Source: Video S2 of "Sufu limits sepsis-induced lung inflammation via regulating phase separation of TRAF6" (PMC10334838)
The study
The authors study how Sufu, a Hedgehog pathway protein, relates to inflammatory signalling through the Toll-like receptor TLR4. Part of the work asks how the signalling protein TRAF6 is organised in cells given lipopolysaccharide (LPS), a bacterial trigger of TLR4.

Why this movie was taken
It is a fluorescence recovery after photobleaching (FRAP) experiment in living GFP-TRAF6-Blue cells, a human HEK-293-derived line carrying TLR4, MD-2 and CD14 and stably expressing GFP-tagged TRAF6 (green). The cells had LPS for 30 min before imaging; a companion movie shows PBS-treated cells. Single confocal panel. The protocol is 5 images before the bleach, then 80 images every 1.5 s. The printed clock runs from 0 to 126 s. The white arrow marks the TRAF6 protein that is photobleached. Scale bar 5 µm.

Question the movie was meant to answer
In LPS-treated cells, what happens over time to the GFP-TRAF6 signal at the bleached spot?

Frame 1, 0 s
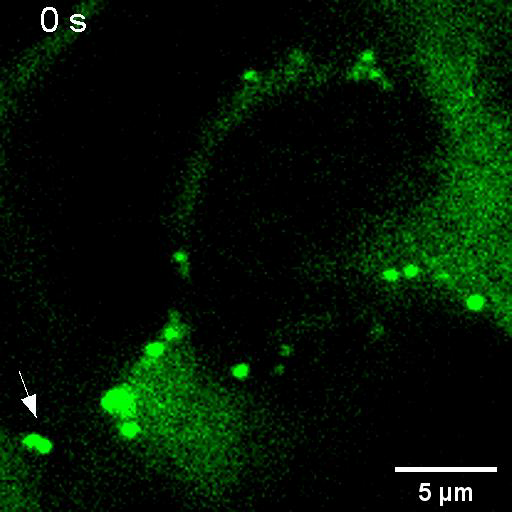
GFP-TRAF6 in this cell is split between a dilute cytosolic pool and dense assemblies, and the experiment asks whether molecules move between the two. TRAF6 is a ubiquitin ligase that acts downstream of TLR4. From other work, LPS delivered through CD14 and MD-2 makes TLR4 recruit MyD88 and IRAK kinases, which gather TRAF6. Its trimeric coiled-coil and TRAF domains and its dimerising RING domain let it build higher-order lattices and make K63-linked ubiquitin chains that activate TAK1 and IKK, and then NF-κB.

Here, 30 min into LPS, TRAF6 forms compact bodies roughly 0.5 to 1.7 µm across, far larger than a single receptor complex. Many lie along the thin cytoplasm bordering a dark, rounded region about 12 µm wide, probably the nucleus, from which TRAF6 is largely excluded. The bodies look saturated, so their true enrichment over the cytosol is underestimated. The arrowed target, still unbleached, is two-lobed, perhaps two bodies touching or fusing.

Bleaching will destroy its GFP fluorescence without removing the protein. Any return must then come from unbleached TRAF6 moving in: fast return would suggest a dynamic, possibly liquid-like condensate, and little return a locked aggregate. This frame alone cannot show that LPS caused the bodies.

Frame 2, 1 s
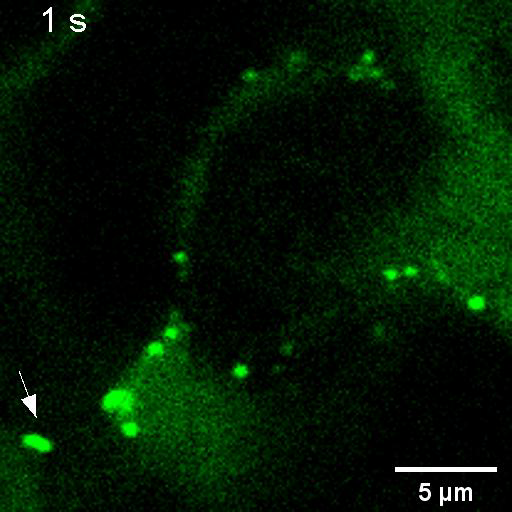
TRAF6 stays in its dense bodies over this second. The arrowed target is still fully bright, so this is the pre-bleach baseline against which any recovery will be judged.

The bodies shift by no more than about 0.1 µm, whereas a free particle this size in water would wander by roughly a micrometre. They are therefore probably held by crowded cytoplasm, cytoskeleton or membrane. Stillness of a whole body says nothing about whether individual TRAF6 molecules enter and leave it.

The target's two lobes now look like one smooth rod. Fusion is possible, but a slight tilt, or saturation hiding the notch, would look the same. Small bodies and cytosol look fainter and softer across the field, which suggests an imaging change rather than TRAF6 release.

The target lies across a dark gap from the main cytoplasm, beside another dilute TRAF6 patch that may belong to a neighbouring cell. That patch is probably its nearest source of replacement molecules.

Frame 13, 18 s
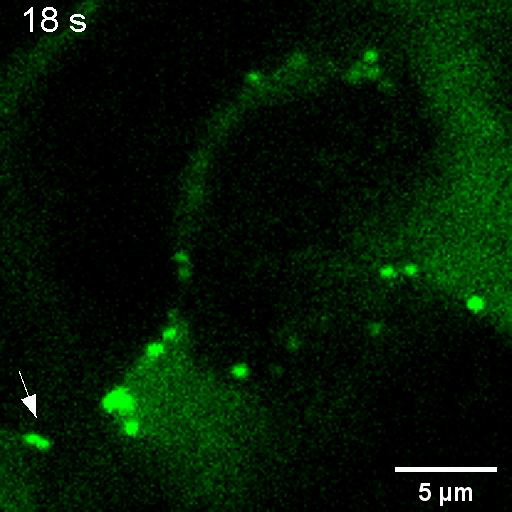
The bleached TRAF6 body is refilling with fluorescent molecules, so much of the TRAF6 in it exchanges rather than being locked in place. The arrowed target is still at full brightness at 6 s and falls to about a quarter of it by 7 s, while neighbouring bodies stay bright. It then climbs to roughly half by 10 s and nearly three quarters by 18 s, a half-time of about 5-7 s. These fractions are upper bounds, because the unbleached core was saturated. Loss was local, and a field-wide focus change is unlikely to explain the return.

Both lobes brighten in place and no visible body merges with them, which favours TRAF6 arriving from the dilute pool, probably as single molecules or small oligomers. Synthesis of new GFP-TRAF6 is far too slow, though some GFP recovering from a dark state could add to the early rise. Small soluble proteins cross a micrometre well within a second, so a rise over about 10 s suggests that binding and release, or a small local supply, sets the pace.

The target remains narrower and dimmer than before. Its notch is visible again, so the earlier smooth rod was probably saturation rather than fusion.

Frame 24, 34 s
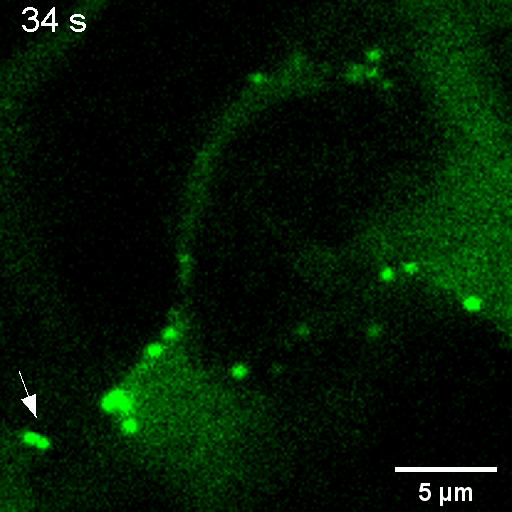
TRAF6 exchange at the bleached body is now slowing, with most of the visible refilling already done. Between 18 and 34 s the target climbs only from about three quarters to nearly nine tenths of its pre-bleach brightness, against a gain of nearly half in the first 11 s after the bleach. Both lobes still fill out visibly over this interval. This fits bleached sites being replaced until exchange nears balance, though a leftover immobile fraction or display saturation would also flatten the curve, so full recovery cannot be claimed.

The two lobes keep their notch and spacing while refilling. TRAF6 can therefore turn over within each lobe without the pair visibly merging, which argues against a very fluid droplet. They may be viscous, gel-like or separately tethered.

Most other TRAF6 bodies barely move. One dim body below the nuclear region shifts about 0.8 µm, irregularly, ending nearer that region, probably by slow diffusion or jostling. It stays far from the target and cannot explain its recovery. The faint pair on the thin cytoplasmic strip dims, which could be drift out of focus rather than disassembly.

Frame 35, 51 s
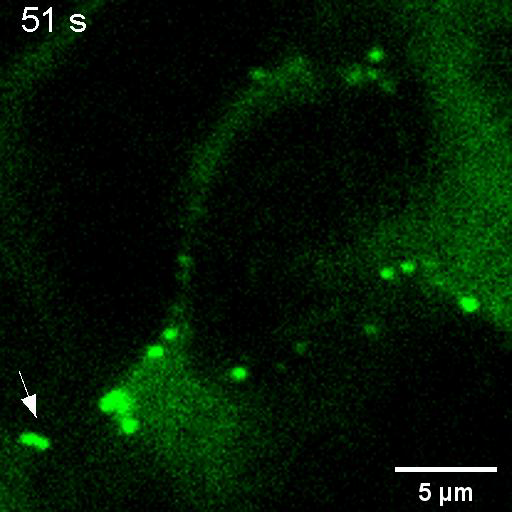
The bleached TRAF6 body has settled close to a plateau: most replaceable molecules have probably been exchanged by now, and arrivals of fluorescent TRAF6 roughly balance departures. The arrowed target stays bright and gains little between 34 and 51 s. Because its core is near saturation, a slow residual rise or a modest immobile fraction would be hidden.

The notch between its lobes is shallower, but the target remains about 1.4 to 1.5 µm long. A fusing liquid pair should shorten and round up, so further filling or saturation explains this better than coalescence, and a viscous, gel-like or tethered pair remains likely.

The dim TRAF6 body below the nuclear region moves another 0.8 µm or so, now mostly in one direction, away from that region. At about 0.05 µm/s it is far slower than typical motor transport, so cytoplasmic drift or hindered diffusion is more likely. The other bodies largely hold their places without visible mergers, so TRAF6 can exchange while the bodies themselves persist.

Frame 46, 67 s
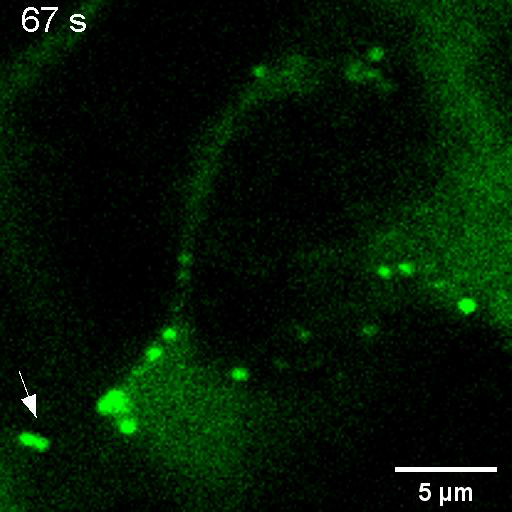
TRAF6 at the bleached body is holding its plateau: between 51 and 67 s the target stays at roughly nine tenths of its starting brightness with no further gain, as expected if fluorescent molecules now enter and leave at about equal rates. Exchange has probably not stopped; it just no longer changes the total. Saturation still hides any small immobile fraction.

The target keeps its length of about 1.5 µm and its two lobes, and the close pair of bodies beside the broad cytoplasm stays about 1 µm apart. TRAF6 therefore turns over within bodies that neither round up nor merge on this timescale, which still favours a viscous, gel-like or tethered assembly.

The dim body below the nuclear region reverses, moving about 0.6 µm back toward it, mostly in the last few seconds. That weakens the earlier suggestion of steady drift and favours hindered diffusion or local jostling. The dilute cytosolic pools keep nearly constant fluorescence, so the supply of unbleached TRAF6 outside the bodies is not visibly drawn down.

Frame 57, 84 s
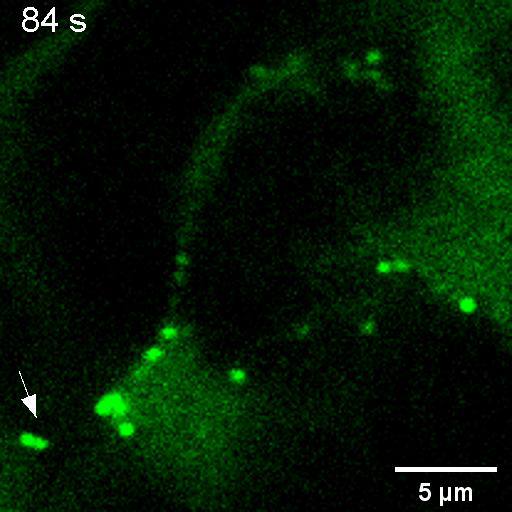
TRAF6 in the bleached body stays at its plateau for another 17 s. The target remains at about nine tenths of its starting brightness and about 1.4 µm long, with its two lobes still distinguishable, so replaceable molecules have probably long since been exchanged. Its slightly slimmer outline is more likely focus or imaging bleaching than net TRAF6 loss, since several unbleached bodies, such as the one on the arch of thin cytoplasm, also look softer.

The close pair beside the broad cytoplasm draws steadily nearer, from about 1.05 to 0.85 µm. In the last several seconds the dimmer member spreads out, and a faint bridge appears between them. They may be touching, but two peaks persist and optical blur could make the bridge, so fusion is not shown.

The bodies along the left edge of the cytoplasm beside the nuclear region shift together by about 0.06-0.16 µm, most at the largest body, while the target barely moves. They are probably carried by slight cell deformation, which fits bodies embedded in their surroundings.

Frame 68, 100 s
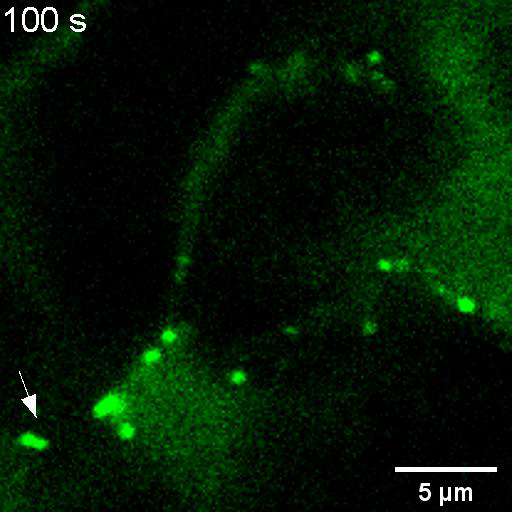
TRAF6 in the bleached body remains at its exchange plateau: the target is as bright and about as long (roughly 1.4 µm) at 100 s as at 84 s, and still two-lobed. Its two lobes have now stayed separate for over 90 s after the bleach, so any fusion must be much slower than the molecular exchange that refilled them.

The close pair beside the broad cytoplasm does not fuse either. It closes to about 0.75 µm near 93 s and opens again to about 0.85 µm by 100 s. The bridge keeps its brightness while the dimmer member fades, so contact is possible, but overlap of two blurred bodies, one sinking out of focus, explains it equally well.

Along the cytoplasmic edge between this pair and the bright round body, faint TRAF6 signal sharpens into a small punctum. A dim spot has flickered near this place since the start, so this is more likely an existing small body coming into focus than a new assembly gathering cytosolic TRAF6. The mobile dim body below the nuclear region shifts about 0.6 µm unevenly, still consistent with hindered diffusion.

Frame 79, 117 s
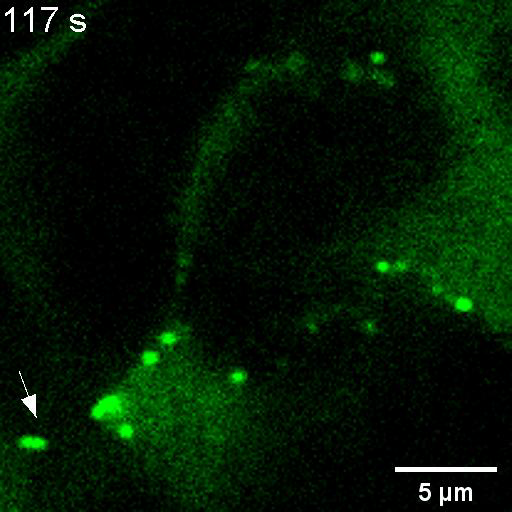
TRAF6 in the bleached body stays largely recovered, but its signal slips by about a tenth between 100 and 117 s. Over the same interval the target's tilt flattens by roughly 10°, while its length stays near 1.3-1.4 µm, so its two lobes probably turn as one joined or co-tethered unit. A rod rotating partly out of the optical section would dim in this way, so the slip is more likely turning or focus than net TRAF6 release. Its notch is hard to see now, but without rounding this is more likely saturation or tilt than fusion.

The close pair beside the broad cytoplasm again stays separate, about 0.8 µm apart. The faint punctum near it blurs and then sharpens again rather than growing steadily, which favours a small existing body moving through focus.

The mobile dim body below the nuclear region travels about 1 µm, mostly toward its dim neighbour, without reaching it. That is about 0.06 µm/s, and given its earlier reversals, hindered diffusion or slow cytoplasmic flow remains likelier than motor transport.

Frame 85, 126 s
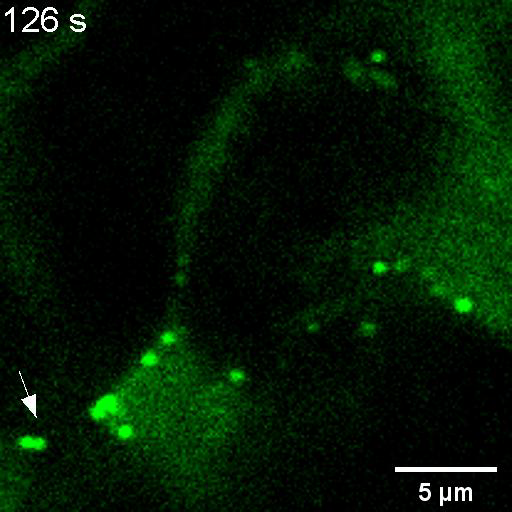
TRAF6 in the bleached body ends the movie still largely recovered, at about four fifths of its pre-bleach signal and steady from 117 to 126 s. The target stays about 1.3-1.4 µm long, and the notch between its lobes is faintly visible again, which supports saturation or tilt rather than fusion as the reason it vanished. The largest body beside the broad cytoplasmic patch also looks more clearly lobed, so both may be clusters of joined, slowly relaxing assemblies.

The close pair on the opposite cytoplasmic edge separates slightly, from about 0.8 to 1.0 µm, while the faint punctum nearby blurs, again without growing. The mobile dim body nearly stalls, as hindered diffusion allows.

Overall, most visible TRAF6 fluorescence returns within tens of seconds while the bodies persist. Such assemblies could probably hold TRAF6 at high local concentration yet let it reach signalling partners. Saturation hides the exact mobile fraction, and attributing this behaviour to LPS requires the PBS comparison and more cells.

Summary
TRAF6 acts downstream of TLR4. In other work, its oligomerisation supports the long K63-linked ubiquitin chains that activate TAK1 and IKK, and so NF-κB [PMC5634496]. In this cell, 30 min into LPS, GFP-TRAF6 occupies a dilute cytosolic pool and compact bodies about 0.5-1.7 µm across. The arrowed two-lobed body is bright from 0 to 6 s and falls to about a quarter by 7 s, after the bleach, while neighbouring bodies stay bright. Fluorescence in both lobes reaches nearly three quarters of baseline by 18 s, nearly nine tenths by 34 s, and a maximum of about 95% at roughly 45-55 s. It then drifts down to about 80% by 117-126 s. That late slip accompanies a slight rotation of the target, and some unbleached bodies also fade, so focus, turning or imaging bleaching explains it better than TRAF6 release. No visible body merges with the target, and the dilute pool stays nearly constant, so TRAF6 probably enters from that pool and replaces bleached molecules. The target stays about 1.3-1.5 µm long and does not round up. The bodies thus outlast the residence of many of their TRAF6 molecules, which could concentrate signalling while keeping TRAF6 available to partners.

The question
The GFP-TRAF6 signal at the bleached spot drops sharply and then recovers with a half-time of about 5-7 s, mostly within 20-30 s, and stays largely recovered to the end. The movie answers this clearly in qualitative terms: 0-6 s gives the baseline, 7 s the loss, 18 and 34 s the recovery, and about 50 s onward the plateau with a slow late decline. It answers only partly in quantitative terms, because the saturated baseline makes the recovered fractions upper bounds. Reversible GFP dark states, or unbleached molecules elsewhere in the body, could contribute to the early rise. In the companion PBS movie, a bleached body regains far less, from about 30% to only about 60% of its signal by 126 s, and is still rising slowly. That fits faster TRAF6 exchange after LPS, but it is one rounder, saturated body per condition, so size and cell differences are not excluded. The PBS cells also contain TRAF6 bodies, so LPS is not needed for bodies to exist. Recovery alone does not prove a liquid condensate: in benchmark systems, classical FRAP could not separate phase separation from binding to clustered sites [PMC9758202].

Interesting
First, the target's lobes refill without coalescing, and a nearby-body pair stays separate for two minutes. In two companion movies of LPS-treated cells, by contrast, touching TRAF6 bodies merge into one within about half a minute. TRAF6 droplets also fuse in 293T cells given another bacterial trigger, ADP-heptose [PMC10865109]. TRAF6 bodies can therefore behave like fluids, and the lobes here may be tethered, aged or more gel-like. I am moderately confident, since saturation obscures the notch. Unsaturated super-resolution imaging with half-body bleaching would separate internal mixing from outside exchange.

Second, several bright bodies line the edges of the dilute cytoplasm. They may be tethered to plasma membrane or endosomes, where TLR4 signals, or be p62 bodies, which recruit TRAF6 when both are overexpressed [PMC5340530]. Confidence is low, because neither the edges nor the bodies are identified. Membrane, endosome, TLR4 and p62 markers in three-dimensional imaging would test it.

Third, a dim body below the probable nucleus wanders irregularly, up to about 1 µm in 17 s, while most bright bodies move less. It may be a smaller, untethered assembly. The difference in movement is fairly clear, but its cause is not. Volumetric tracking of many bodies by size, with actin or microtubule disruption, would distinguish size-limited diffusion from anchoring.

